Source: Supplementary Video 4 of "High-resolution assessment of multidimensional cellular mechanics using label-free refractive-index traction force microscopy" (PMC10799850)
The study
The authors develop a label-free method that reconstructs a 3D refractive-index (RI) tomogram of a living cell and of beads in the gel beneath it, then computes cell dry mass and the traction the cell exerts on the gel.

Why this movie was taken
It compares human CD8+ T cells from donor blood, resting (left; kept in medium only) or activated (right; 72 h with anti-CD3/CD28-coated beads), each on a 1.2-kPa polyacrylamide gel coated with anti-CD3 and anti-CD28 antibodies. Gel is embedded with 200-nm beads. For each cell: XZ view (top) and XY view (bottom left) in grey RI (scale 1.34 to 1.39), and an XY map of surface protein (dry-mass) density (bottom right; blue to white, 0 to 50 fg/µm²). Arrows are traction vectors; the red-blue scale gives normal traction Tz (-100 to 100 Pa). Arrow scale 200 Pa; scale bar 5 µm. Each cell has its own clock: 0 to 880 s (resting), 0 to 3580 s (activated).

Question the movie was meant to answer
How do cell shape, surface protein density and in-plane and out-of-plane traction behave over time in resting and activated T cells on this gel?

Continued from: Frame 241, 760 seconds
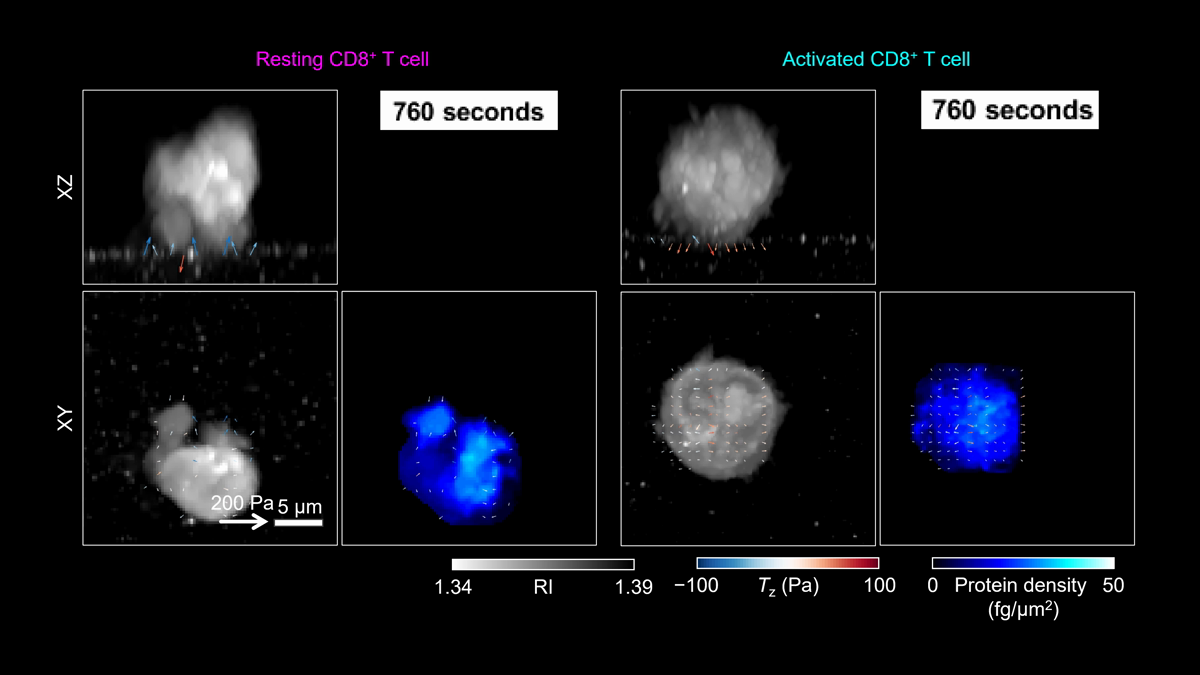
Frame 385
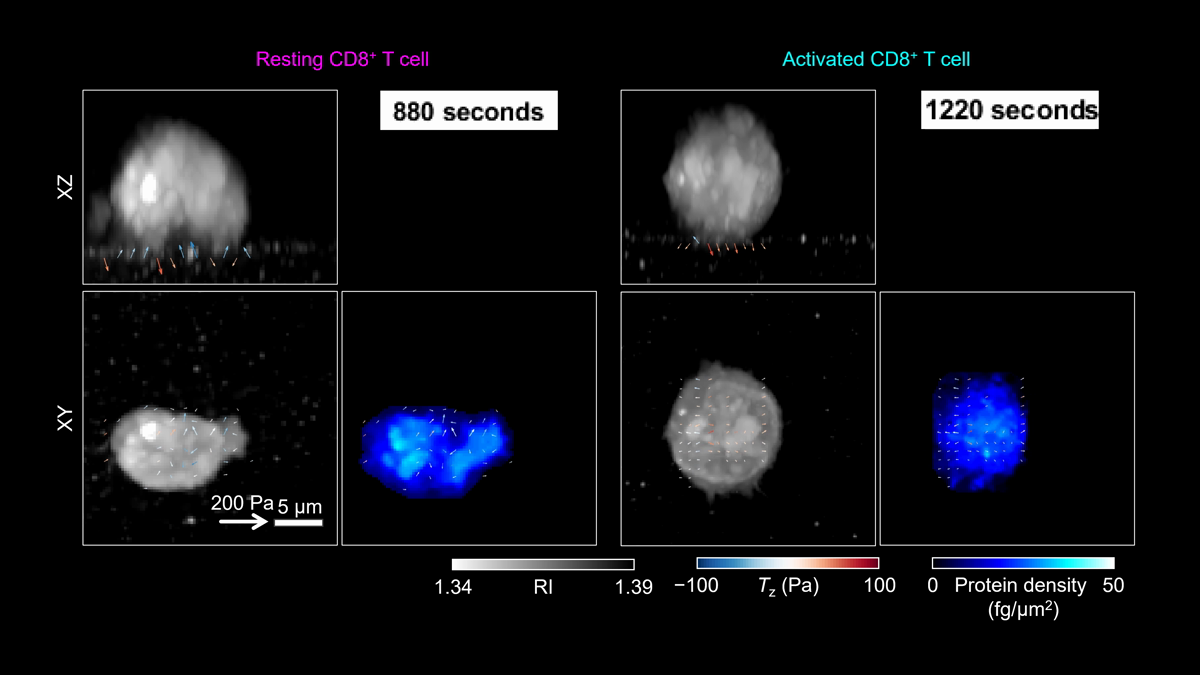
The resting cell finishes its record still re-siting its contacts. By 840 seconds it has stretched across the gel, with a dense, round protein core several micrometres beyond the old lobe and a smaller focus at the opposite end. The lobe I called a pivot is no longer separate, so it was temporary or absorbed. By 880 the cell is a broader dome with a short end lobe, and the core has broken into clumps within a footprint about 15 µm long. Upward pull lies beneath the centre and outer edges, with downward push between them, probably as actomyosin shortening loads several adhesions together. The resting clock stops here, so its later stillness is not stable attachment.

The activated cell holds the contact it has built but lets its load fall away. The side process withdraws by 840 seconds, yet the footprint as a whole stays near 100 µm² and its centre slightly densifies through 1220. Downward push meanwhile declines steadily to a low around 1060 to 1160, then begins to recover. Load and contact are therefore separable: falling cortical tension or less actin-driven pushing could relax the gel without detachment, although reconstruction drift could mimic it. Small edge spikes come and go, suggesting that its actin remains active.

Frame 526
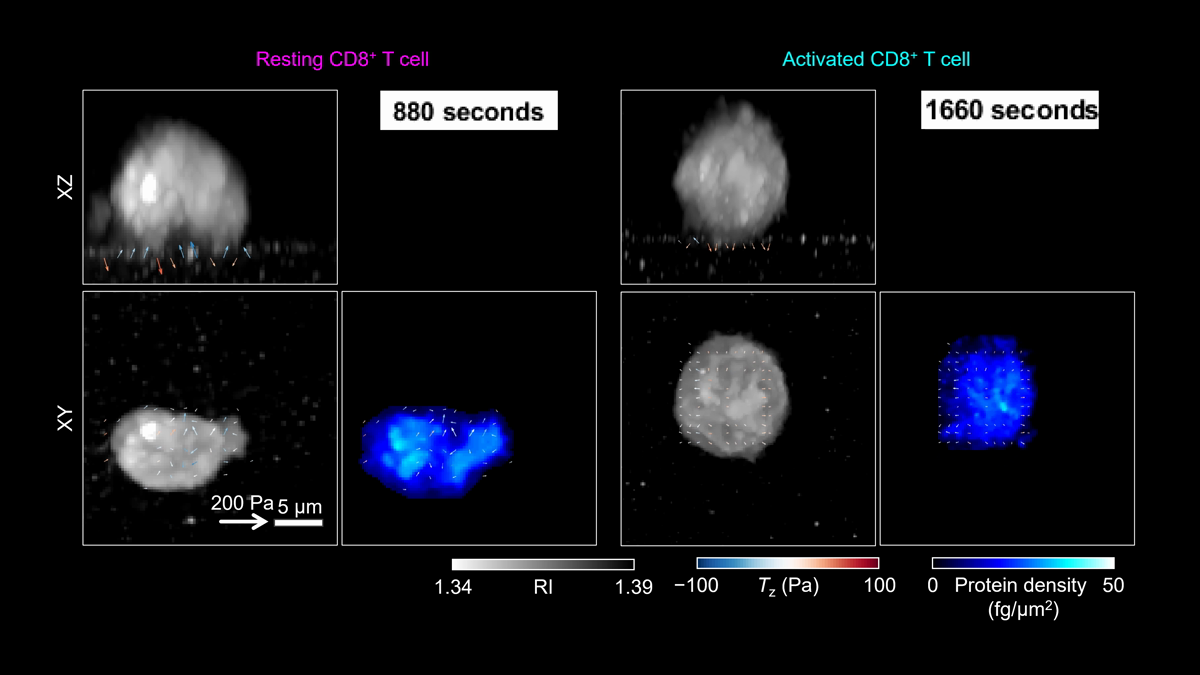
The activated cell slowly shifts its whole body across the gel on a contact of steady size. It moves about 3–4 µm in some 7 minutes, mostly sideways in the plane, while beads outside it stay in place. Sample drift therefore cannot explain this shift. The basal protein moves with the body, so the contact is being re-sited rather than widened. Small actin-driven protrusions with turnover of short-lived adhesions could produce this creep, but rolling or passive displacement of a loosely tethered cell would look similar.

Downward push surges around 1240 seconds, when protein density and footprint barely change, then declines to among its lowest values by 1660, with only a trace of upward pull at one edge. The surge strengthens the view that the cell can vary its load on a similar contact. Around 1440 seconds the cell briefly gathers a denser, off-centre protein core above a slightly wider footprint, but this has dispersed by about 1540. A flank process near 1600 is also gone by 1660. Neither closer contact nor strong pulling has consolidated. The resting cell's record remains frozen at 880 seconds and adds nothing new.

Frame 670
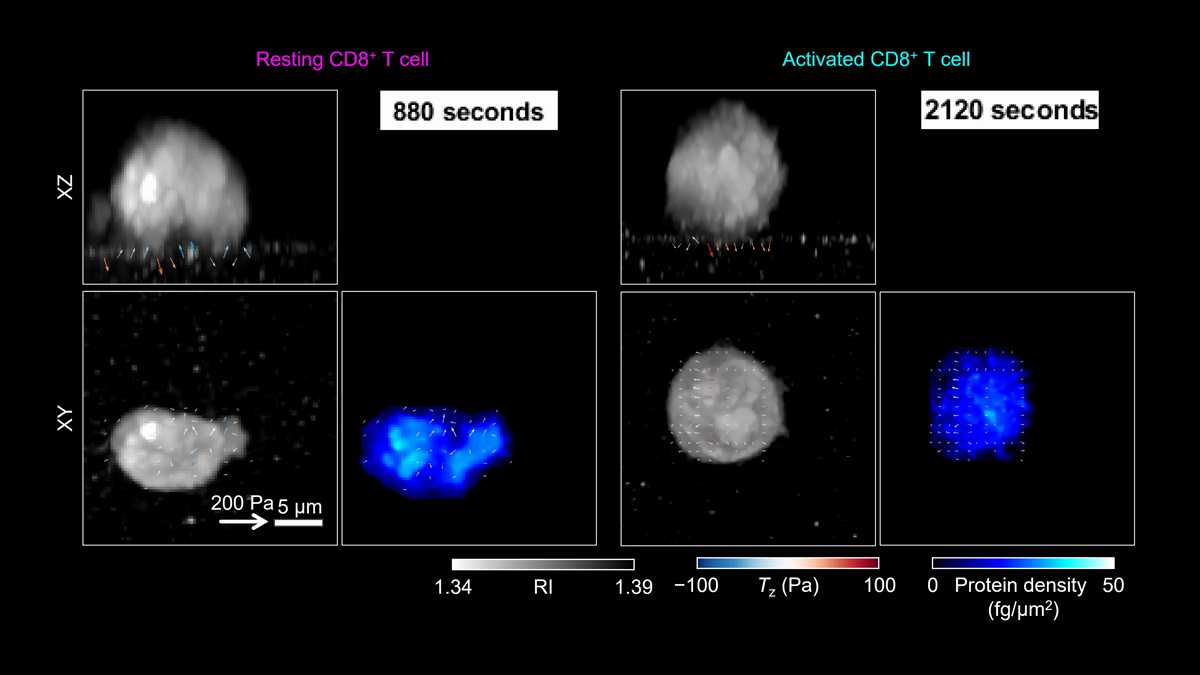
The activated cell largely stops creeping and presses on the gel in pulses from a contact that stays about the same size. Its body wanders by only 1–2 µm, so the earlier displacement did not become sustained migration. Downward push strengthens by 1820 seconds, eases by 1960, rises again to 2060 and then partly relaxes, with only weak upward pull at one edge.

The first rise coincides with visitors beside the cell: a granular, highly refractile body appears at its flank level at 1760 and 1780 seconds, and thin sheets or strands at 1840 and 1860, all gone by 1880. It is probably another cell or debris drifting past. It shows only in side view, so whether it touched the cell is unknown, but push was strongest under that side. A mechanical nudge, an optical disturbance or coincidence are all possible. The second rise has no such visitor and comes with more diffuse basal protein, so push does not simply follow how much mass lies near the gel. Changing cortical tension or actin-driven pushing could vary the load.

A tapered flank process at 1820 seconds is gone by 1900, and another on the opposite flank at 1980 is gone by 2060; neither widens the footprint lastingly. The resting record remains frozen.

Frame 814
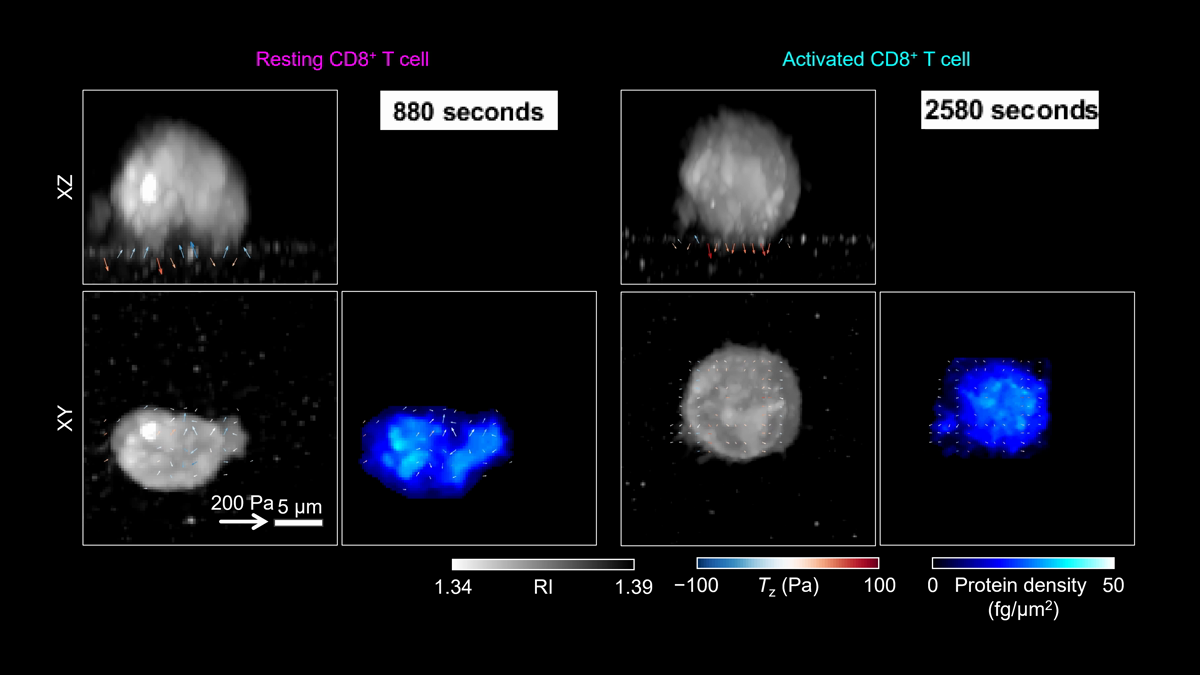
The activated cell first condenses the protein at its contact while pressing less, then presses again as the contact re-expands. From 2120 to 2360 seconds its basal protein core grows denser, from roughly 23 to 28 fg/µm² at its densest, while downward push fades and the footprint shrinks a little. More mass near the gel therefore comes with less push here, which argues against weight of contact setting the load. The movie cannot show what condenses; gathering of cytoplasm or organelles toward the antibodies is one possibility.

From about 2440 seconds the footprint regains its size without its core densifying further, and the body sits slightly lower, about 2 µm from its 2120-second position, within the wandering already seen. A small process on the flank it is leaving slopes down above a separate patch of basal protein, visible by 2560. That process could be a fresh probe or a lagging contact. Downward push in the side section builds to a peak at 2580, with weak upward pull at both edges, but across the whole footprint the rise is slight. The final peak may thus be local, from cortical or actin-driven pressing through part of the contact. The resting record remains frozen.

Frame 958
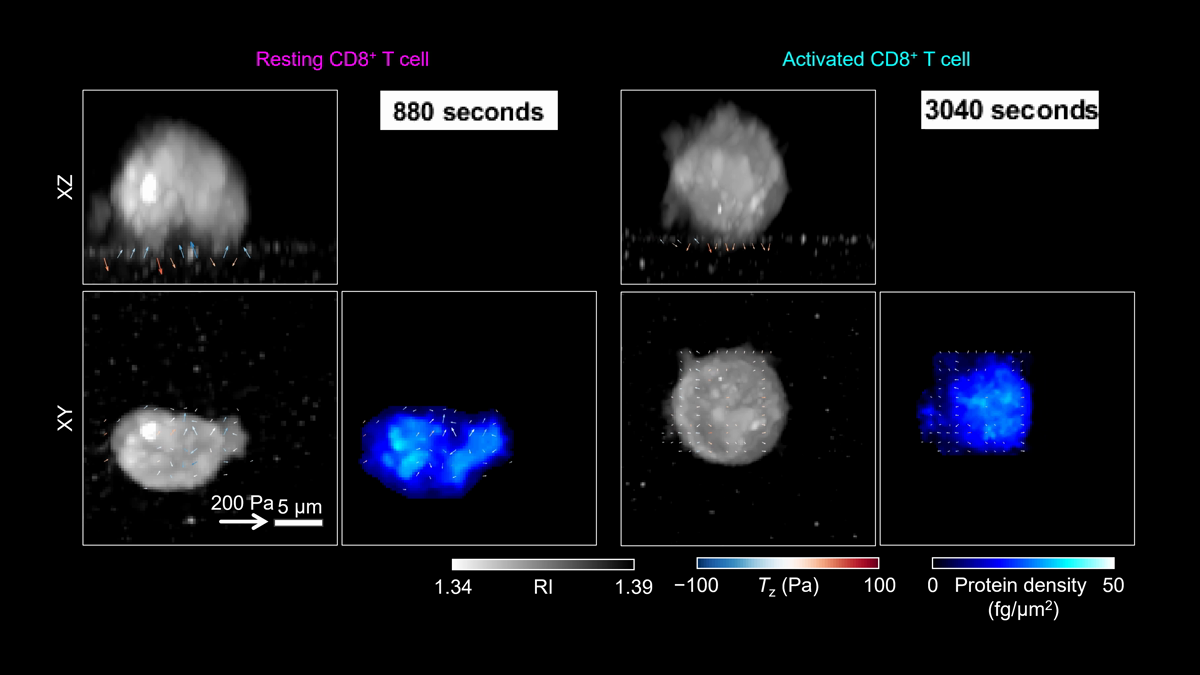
The activated cell loses the strong push it had at 2580 seconds and puts its visible activity into surface protrusions rather than a wider contact. Downward push falls sharply within 60 seconds, partly recovers between about 2720 and 2940, then eases again, with only traces of upward pull at the edges, while the basal protein core keeps roughly the same density. Load again varies without a matching change in nearby mass; relaxing cortical tension or less actin-driven pushing could lower the force without detachment.

The separate basal patch is gone by 2660, returns briefly on the same flank near 2740, and is back by 3040 beneath a ragged sheet hanging down that flank, favouring repeated probing over a lagging contact. Spikes and ruffles also crown the upper surface, notably around 2820–2900, probably reflecting Arp2/3-driven actin turnover away from the antibodies. Body and contact drift back about 1–2 µm, so the earlier shift was wandering. The resting record remains frozen.

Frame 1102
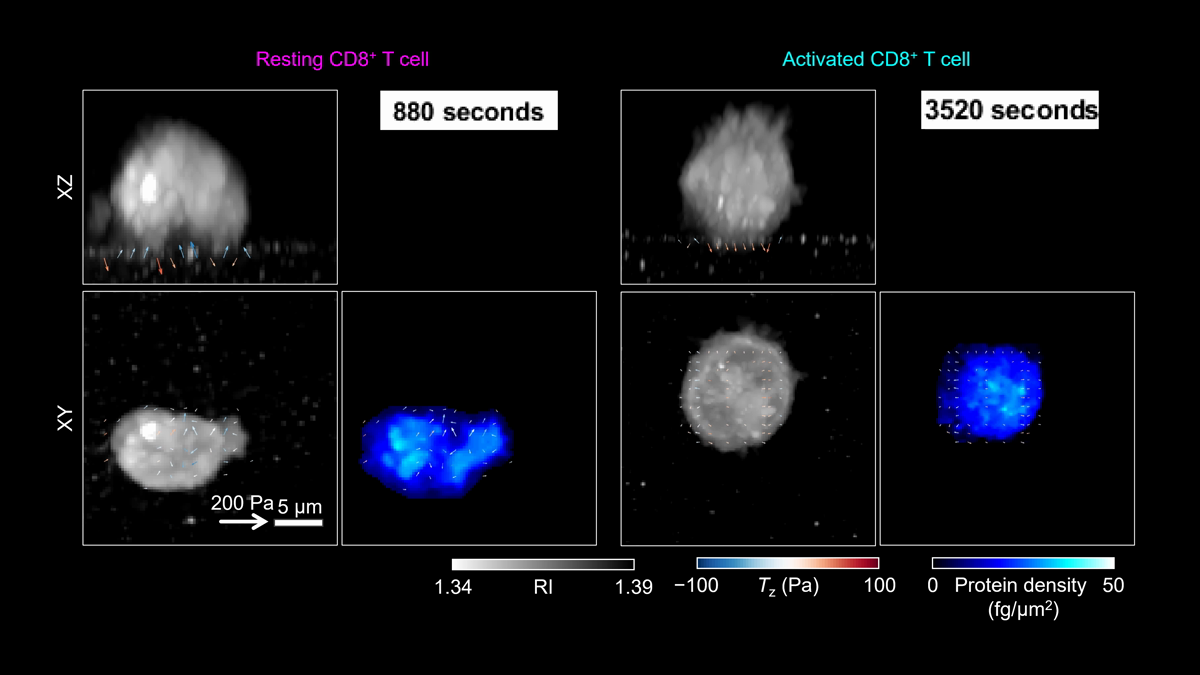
The activated cell withdraws its flank probe and keeps its actin activity on the surface facing away from the antibodies, while its contact below hardly changes. The ragged sheet shrinks and its separate basal protein patch has merged or gone by 3120 seconds. By 3200 the flank is smooth and the footprint compact, supporting repeated probing over a lagging contact. Spikes and folds then crown the upper surface from 3280 onward, changing shape within 80 seconds, probably through Arp2/3-driven actin turnover.

Beneath it, the denser protein centre stays similar, but downward push is now steady and weak, far below its strength at the start. The weak upward pull beneath the old sheet fades, as if that process had carried it, with only a trace at the opposite edge by 3520. Body and contact shift another 1–2 µm, within earlier wandering. After nearly an hour, this activated cell has a denser contact than when it landed and presses less, whereas the resting cell, whose record remains frozen, repeatedly spread and pulled. With one cell of each kind, that contrast cannot be generalised.

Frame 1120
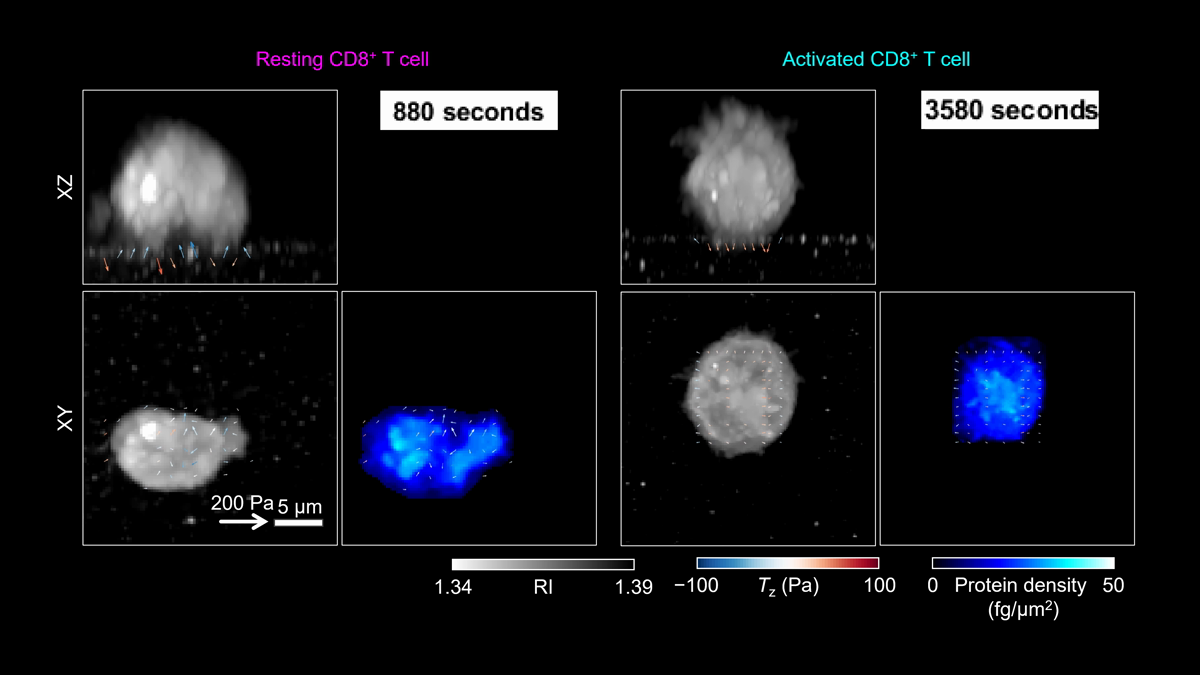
The activated cell ends its record turning over protrusions on the surface away from the antibodies, above a contact that barely changes. Within 60 seconds, a small spike on one flank has shrunk and the upright crown of spikes has become a ragged fold overhanging the opposite shoulder. Remodelling this fast fits continued actin assembly and disassembly, probably Arp2/3-driven. Beneath the body, the protein centre stays moderate in density and the footprint shows no lasting spread. Downward push rises slightly near one edge by 3560 seconds and then eases, no more than earlier fluctuations, with only a trace of upward pull beside it.

One caution about my earlier notes: a T cell's buoyant weight should supply far less than 1 Pa, so sustained pressing must be balanced by pull elsewhere. The weak visible edge pull seems insufficient, so balancing forces may be unresolved, or the push partly a reconstruction error. The resting record remains frozen.

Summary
Both CD8+ T cells meet anti-CD3/anti-CD28 on a soft gel. In other work, CD3 engagement drives an actin-dependent push, then a pull (PMC3091878). The resting cell re-sited its contact throughout its 880 s. It probed with short-lived lobes (0–160 s), stretched between two dense protein regions (300 s), then dropped one and swung about the other (320 s). It later planted footholds and moved its body onto them (340–360, 600–700 and 740–760 s), yet never settled. Upward pull was frequent and intermixed with downward push, as expected if contraction loads several adhesions, and nearly vanished at 200 and 320 s.

The activated cell stayed larger and rounder for 3580 s. It nearly lost contact by about 300 s, rebuilt it until about 740 s, then held a footprint near 100 µm². It crept 3–4 µm between 1220 and 1660 s and otherwise wandered. Its push came in pulses and declined overall, while protrusions turned over on its flanks and, late on, its upper surface. Actin and myosin were not imaged, so their roles are inferred.

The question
The movie answers partly. The resting cell changes shape within 20 s. Its basal protein splits, joins and moves between dense foci, and its normal traction mixes pull and push (0, 300, 700, 880 s). Its in-plane traction is local and changeable, at times directed inward or between foci (300, 560 s). The activated cell keeps a rounded body. Its protein is sparser: the area above 10 fg/µm² falls to 5–7 µm² at 280–300 s, rises to about 75–80 µm² by 740 s, then stays near 65–80 µm², while its centre densifies. Its traction is mainly downward, strongest in the first minute and weak by 3080–3520 s. Its in-plane traction is small; in side view it fans outward from the body's centre, most clearly in the first 200 s. With one cell each, unequal durations and straight-edged activated footprints, differences cannot be attributed to activation.

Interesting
The resting cell moves by planting, then swinging, around retained contacts (320, 600–700, 740–760 s). This could let a T cell scan a surface without detaching. I am confident of the sequence, less of its mechanism. Imaging LifeAct and myosin light chain, with Arp2/3 or myosin II inhibition, would test it; fewer steps on non-stimulating antibody would implicate receptor signalling.

The activated cell's push comes apart from its contact: it falls while footprint and density hold (760–1100 s), surges at 1240 s, and is lowest when basal protein is dense (after 3000 s). Outward shear with indentation is known beneath cytotoxic T cells (PMC6946705), and a rounded T cell in Supplementary Video 5 also presses centrally, with weak edge pull. Yet push here lacks a clearly visible counter-pull and persists when the body looks raised (300 s). Supplementary Video 1's cell-free gel shows almost no apparent displacement for 1120 s, which argues against drift but not against optical error caused by the cell itself. Tracking fluorescent beads alongside RI, and repeating over an unattached cell, would distinguish these.

The resting cell contains a compact, very high-RI body a few micrometres long, conspicuous at 700 and 880 s. It could be clustered lipid droplets, dense chromatin or overlapping structures. Its presence is clear, its identity a guess. Lipid and DNA dyes in the same tomograms would identify it.

